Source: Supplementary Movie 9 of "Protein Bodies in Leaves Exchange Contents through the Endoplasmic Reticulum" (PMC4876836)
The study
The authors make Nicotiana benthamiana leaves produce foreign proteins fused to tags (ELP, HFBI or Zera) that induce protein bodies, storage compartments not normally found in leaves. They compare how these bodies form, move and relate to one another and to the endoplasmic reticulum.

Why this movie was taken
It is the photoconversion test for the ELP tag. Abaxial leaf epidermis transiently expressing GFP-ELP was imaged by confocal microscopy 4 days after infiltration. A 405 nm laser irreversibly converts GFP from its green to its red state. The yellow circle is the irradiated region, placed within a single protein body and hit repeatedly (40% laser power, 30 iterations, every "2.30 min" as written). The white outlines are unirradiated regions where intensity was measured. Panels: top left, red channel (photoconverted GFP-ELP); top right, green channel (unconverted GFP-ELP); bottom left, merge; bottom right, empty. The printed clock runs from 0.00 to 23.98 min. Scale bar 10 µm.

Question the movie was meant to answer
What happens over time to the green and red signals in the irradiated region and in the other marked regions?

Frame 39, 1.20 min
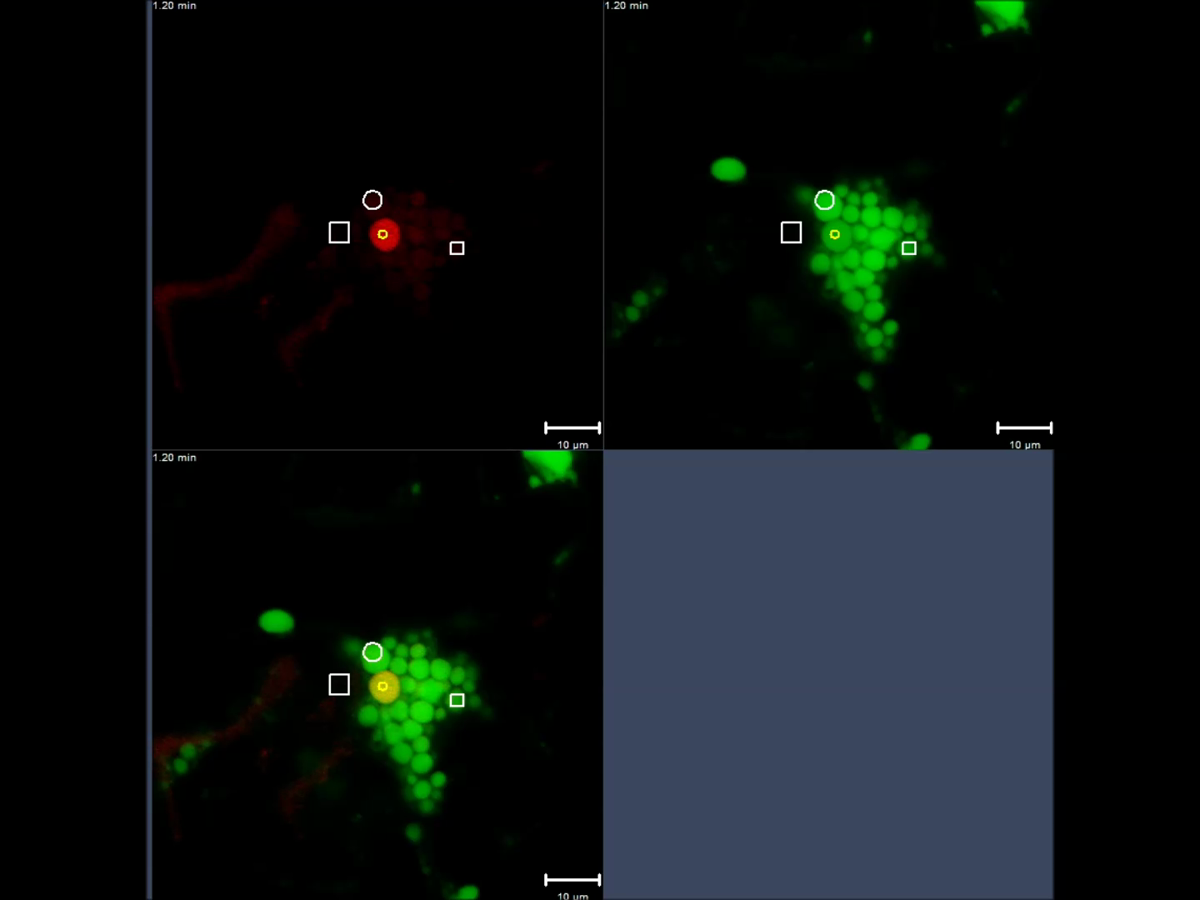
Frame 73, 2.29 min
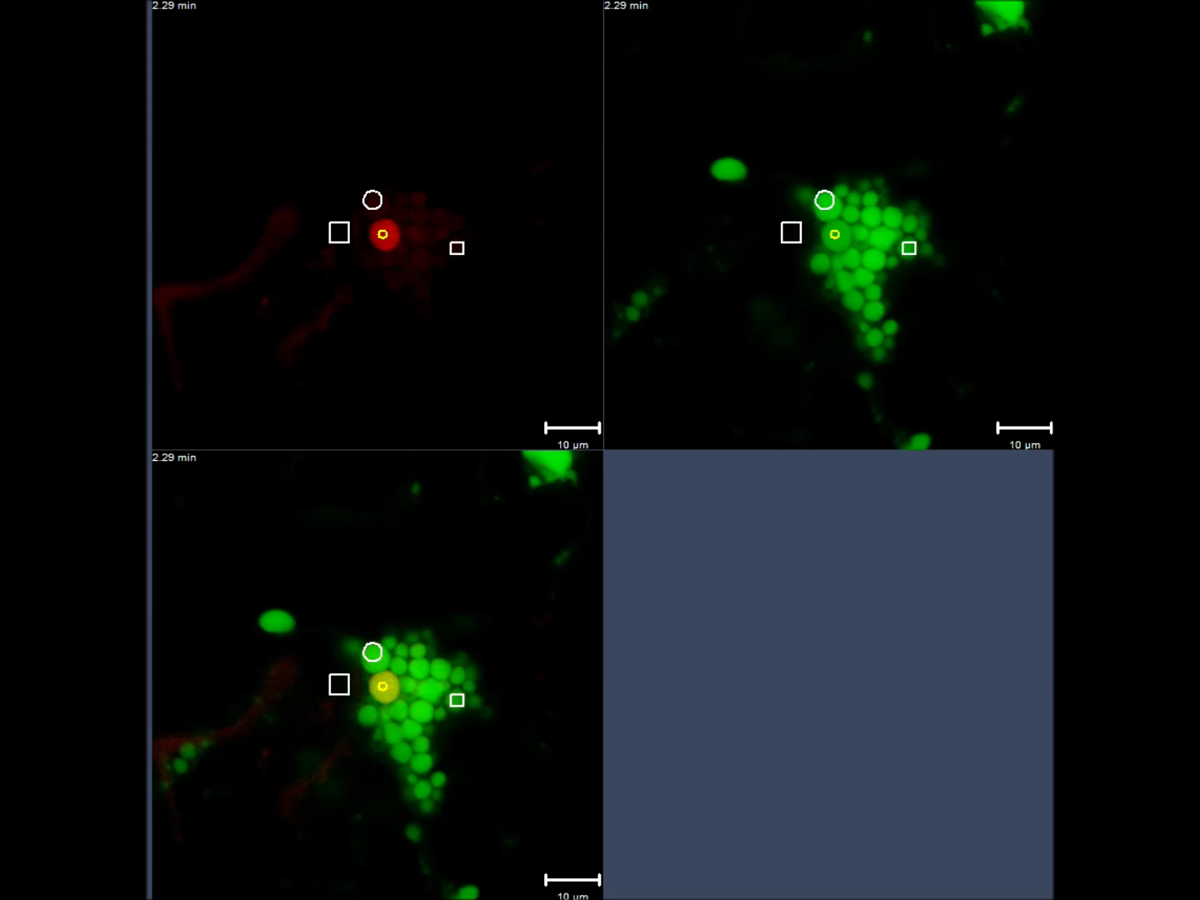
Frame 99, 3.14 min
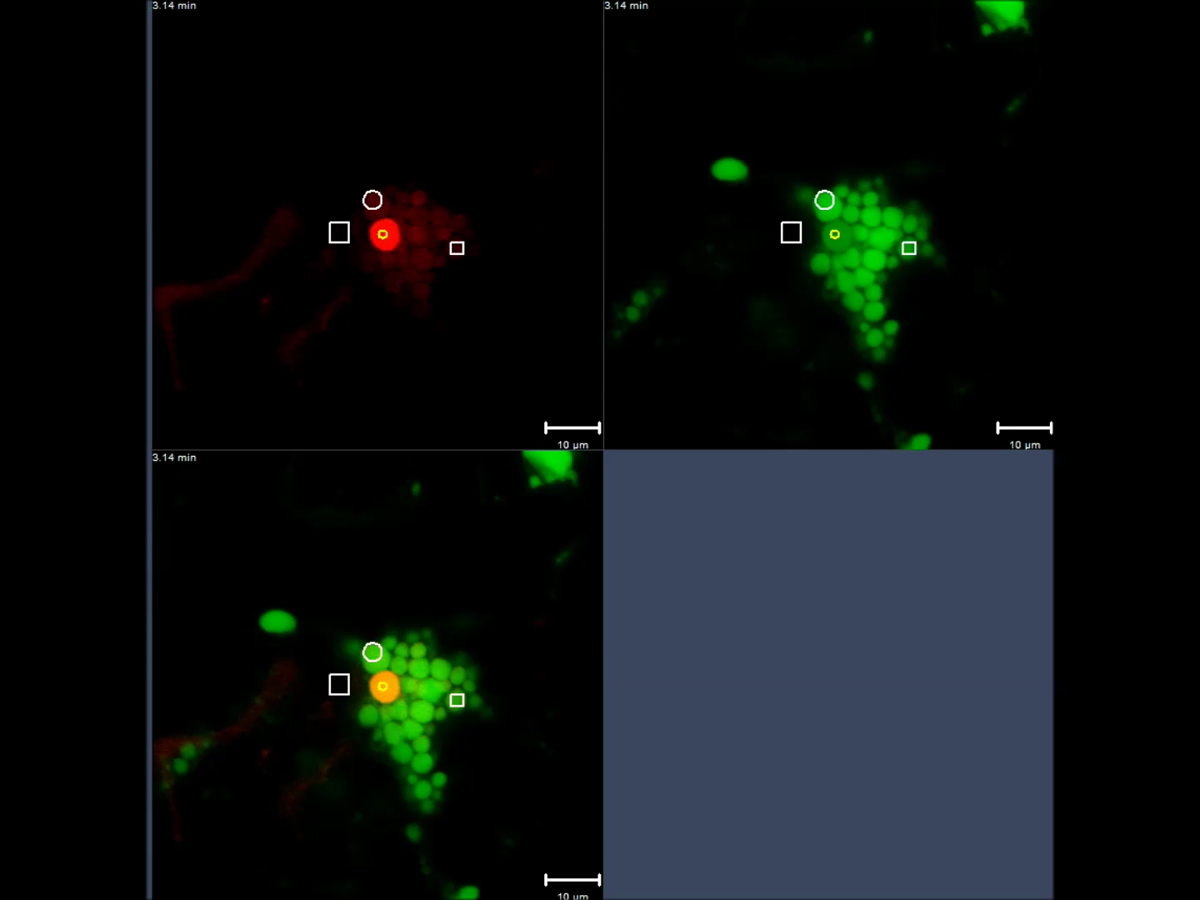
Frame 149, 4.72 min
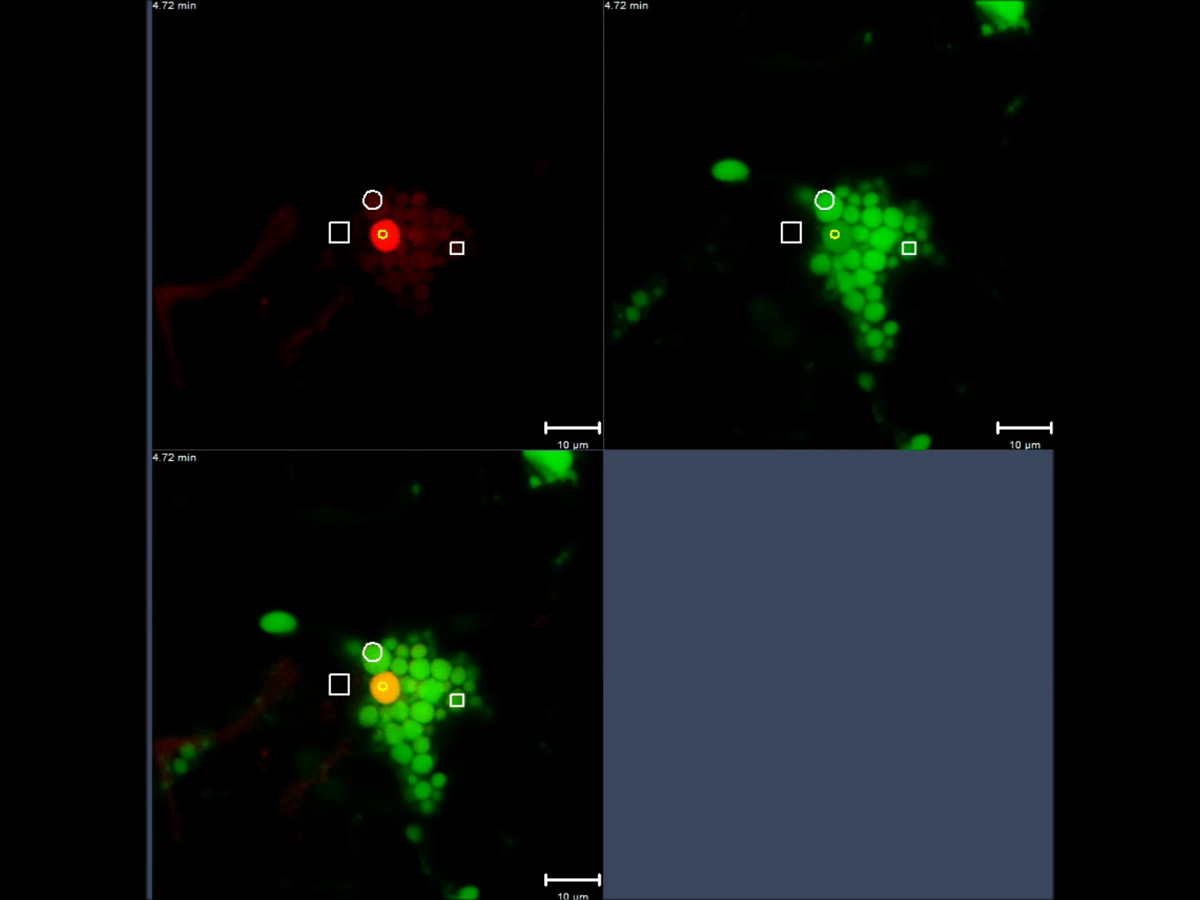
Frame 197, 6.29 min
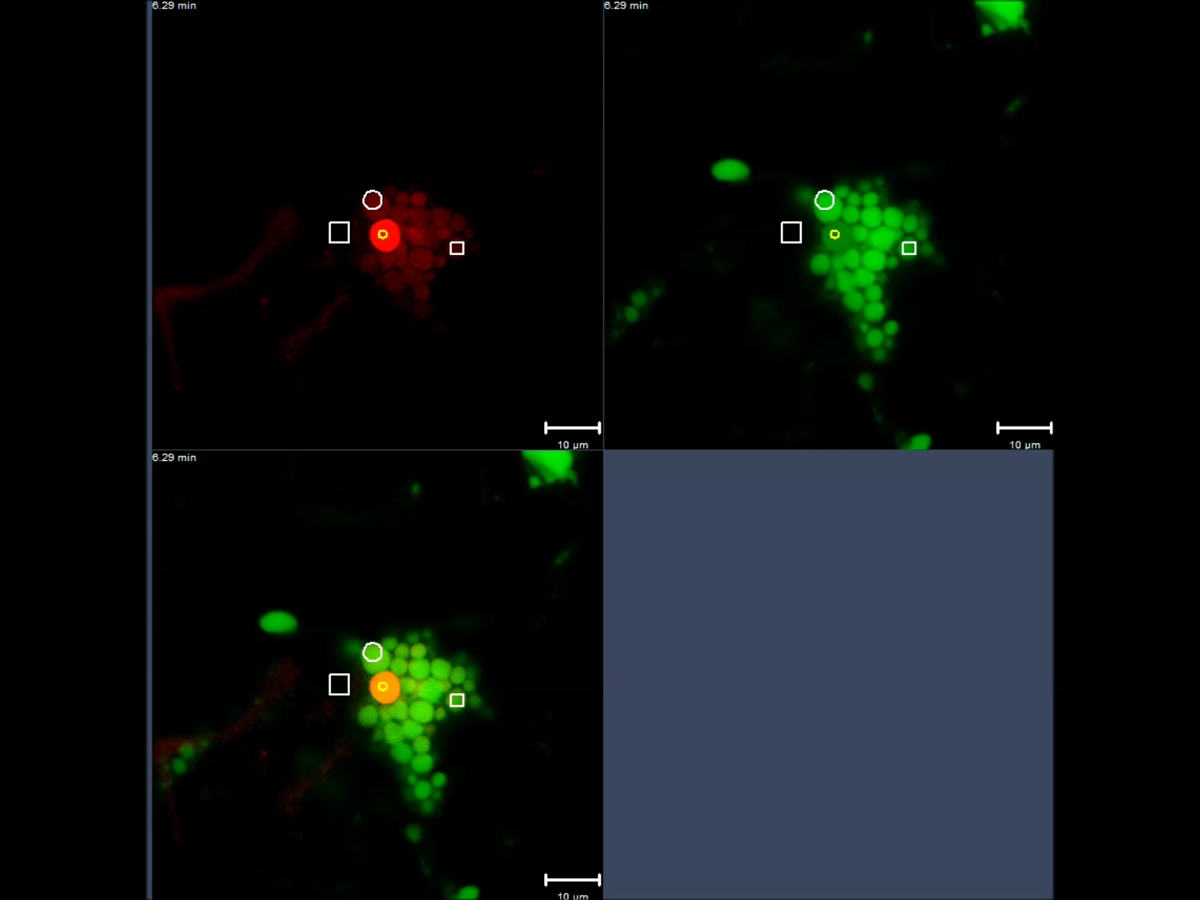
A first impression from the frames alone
Neighbouring bodies keep gaining converted GFP-ELP in laser-locked steps after the target is no longer richer than them. Seen: the kymograph through bodies next to the target shows about ten sharp vertical steps in converted signal, one per laser treatment, each followed by a flat or fading stretch. The last two steps (about frames 617-625 and 691-700) still occur although the target has by then faded to about the level of the large central body. Inference: diffusion through ER should follow the difference between target and neighbour and continue between pulses. Steps that persist with almost no standing difference, and stop while the difference is steep early on, fit conversion in place by scattered or out-of-focus 405 nm light for much of the gain. Caveats: the target is drifting out of focus, so its true content may be underestimated, and each pulse briefly makes it brightest again, so very rapid transfer is not excluded.

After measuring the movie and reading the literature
Neighbouring bodies redden only at laser pulses
In one leaf cell cluster, storage bodies outside the laser spot gained red signal in the roughly 15 seconds after each of ten laser pulses and then faded, however much red protein the target held, so the published gradual spread is not steady diffusion, but whether stray light or very fast transfer causes the jumps is untested.

What cannot be settled comes first. The decisive tests, a spot beside the cluster, fixed tissue and matched pulses for ELP and Zera, are not in these movies. The nearest control went against a simple stray-light account: Zera neighbours dip by 20% in green at the pulse but gain almost no red.

The observation itself is solid within one cluster. Bodies outside the spot gained red at the pulse in 159 of 160 body-by-pulse measurements, and faded between pulses in 141 of 144 intervals. Sham times gave only losses, 18 of 18. The idea that the target is no longer richer holds for few bodies: in 4 of 4 such cases the body still stepped up, but the average neighbour remained poorer than the target before every pulse from the second on.

Steady diffusion should follow the target-neighbour difference and continue between pulses. In the paper's unclipped traces, target red after a pulse roughly doubles over pulses 1-5 while ROI-2 steps stay about 13-16 (by eye). Steps follow the neighbour's own green in all ten pulses. The HFBI movie shows the staircase too, with clear real export between pulses.

Each pulse also briefly dims neighbours' green by 3-9%. Bodies with larger dips gain more red, even allowing for distance (rho 0.58). The authors suggest that GFP rushes to the target, but the target loses green at the same moment, and neighbours lose about four times more. Zera bodies, which scarcely exchange, dip as well. GFP photoswitching is a known hazard. So the pulse acts optically on bodies it was not aimed at. That this same light turns them red is inferred.

Against that inference, besides Zera: an isolated body is spared where cluster bodies at similar distance are not, step per green varies between bodies, the rise takes two scans, and steps shrink in pulses 7-10 as the target fades, although the dip shrinks equally. A small mobile pool moving within seconds, or pulse-triggered photochemistry, remains possible. I put conversion in place at about 50% and fast transfer at about a third.

The steps are published in Fig 6n,p for six pulses and read as trafficking; Fig 9 models that. The nearest paper is the source itself. What is left as new is the comparison of step with source, the fading between pulses, and the green budget that rules out transfer as the cause of the dip.

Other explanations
1. Very fast transfer of a small mobile pool within about 15 s, the rest of the target held back (about 33%). For: Zera contrast, two-scan rise, cluster-confined effect, whole target body reddens from a small spot; a fixed mobile pool converted per pulse would give constant steps. Against: needs an abrupt stop while the target is several-fold richer; steps occur in bodies already matching the target (4 of 4).
2. Diffusion driven by the target-neighbour difference as sole cause (about 5%). Against: checks and Fig 6n. For: declining steps in pulses 7-10; 3 of 144 non-negative slopes.
3. Pulse-triggered photochemistry in the cluster, or delayed red maturation (about 10%). For: two-scan rise with green dip; GFP redding has light-independent steps. Untested.
4. Display or codec artefact (about 2%). Against: 18 of 18 sham values negative; published traces, unclipped, show the steps.
Real exchange also exists: HFBI target red fell 42/min after pulse 1 while its green rose. In that movie, steps in far rings grow with time (0 to 14-17), which fits arriving protein or the display floor.

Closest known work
PMC4876836 (source, opened) is nearest: same steps plotted, read as trafficking. Left as new: the steps do not follow the source, bodies fade between pulses, and the green dip cannot be transfer to the target.
PMC4493561 (opened): same group's 405 nm GFP redding method, with repeated irradiation to track movement; no control for conversion outside the spot in the text read.
PMC4169462 (passages opened): reversible GFP photoswitching gives false FRAP recovery; same kind of artefact as the dip, but not red conversion of neighbours.
PMC7405548 (passages opened): redding intermediates change without light; no organelles.
PMC3224952: search result only. Searches 26, 31, 38 found no stray-light case in protein bodies.

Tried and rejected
A check used a wrongly placed box in Video 10 and took a later codec refresh for the pulse; redone in a check. A check body set contained outline artefacts; redone in a check (the earlier rho 0.65-0.91 and 'five bodies' are withdrawn). Target gain ratios from clipped pulses 2-6 not used. First-scan fraction against distance: no consistent trend, so no travelling front seen at 7 s sampling. The per-pulse dip-step correlation may partly reflect focus drift affecting both.

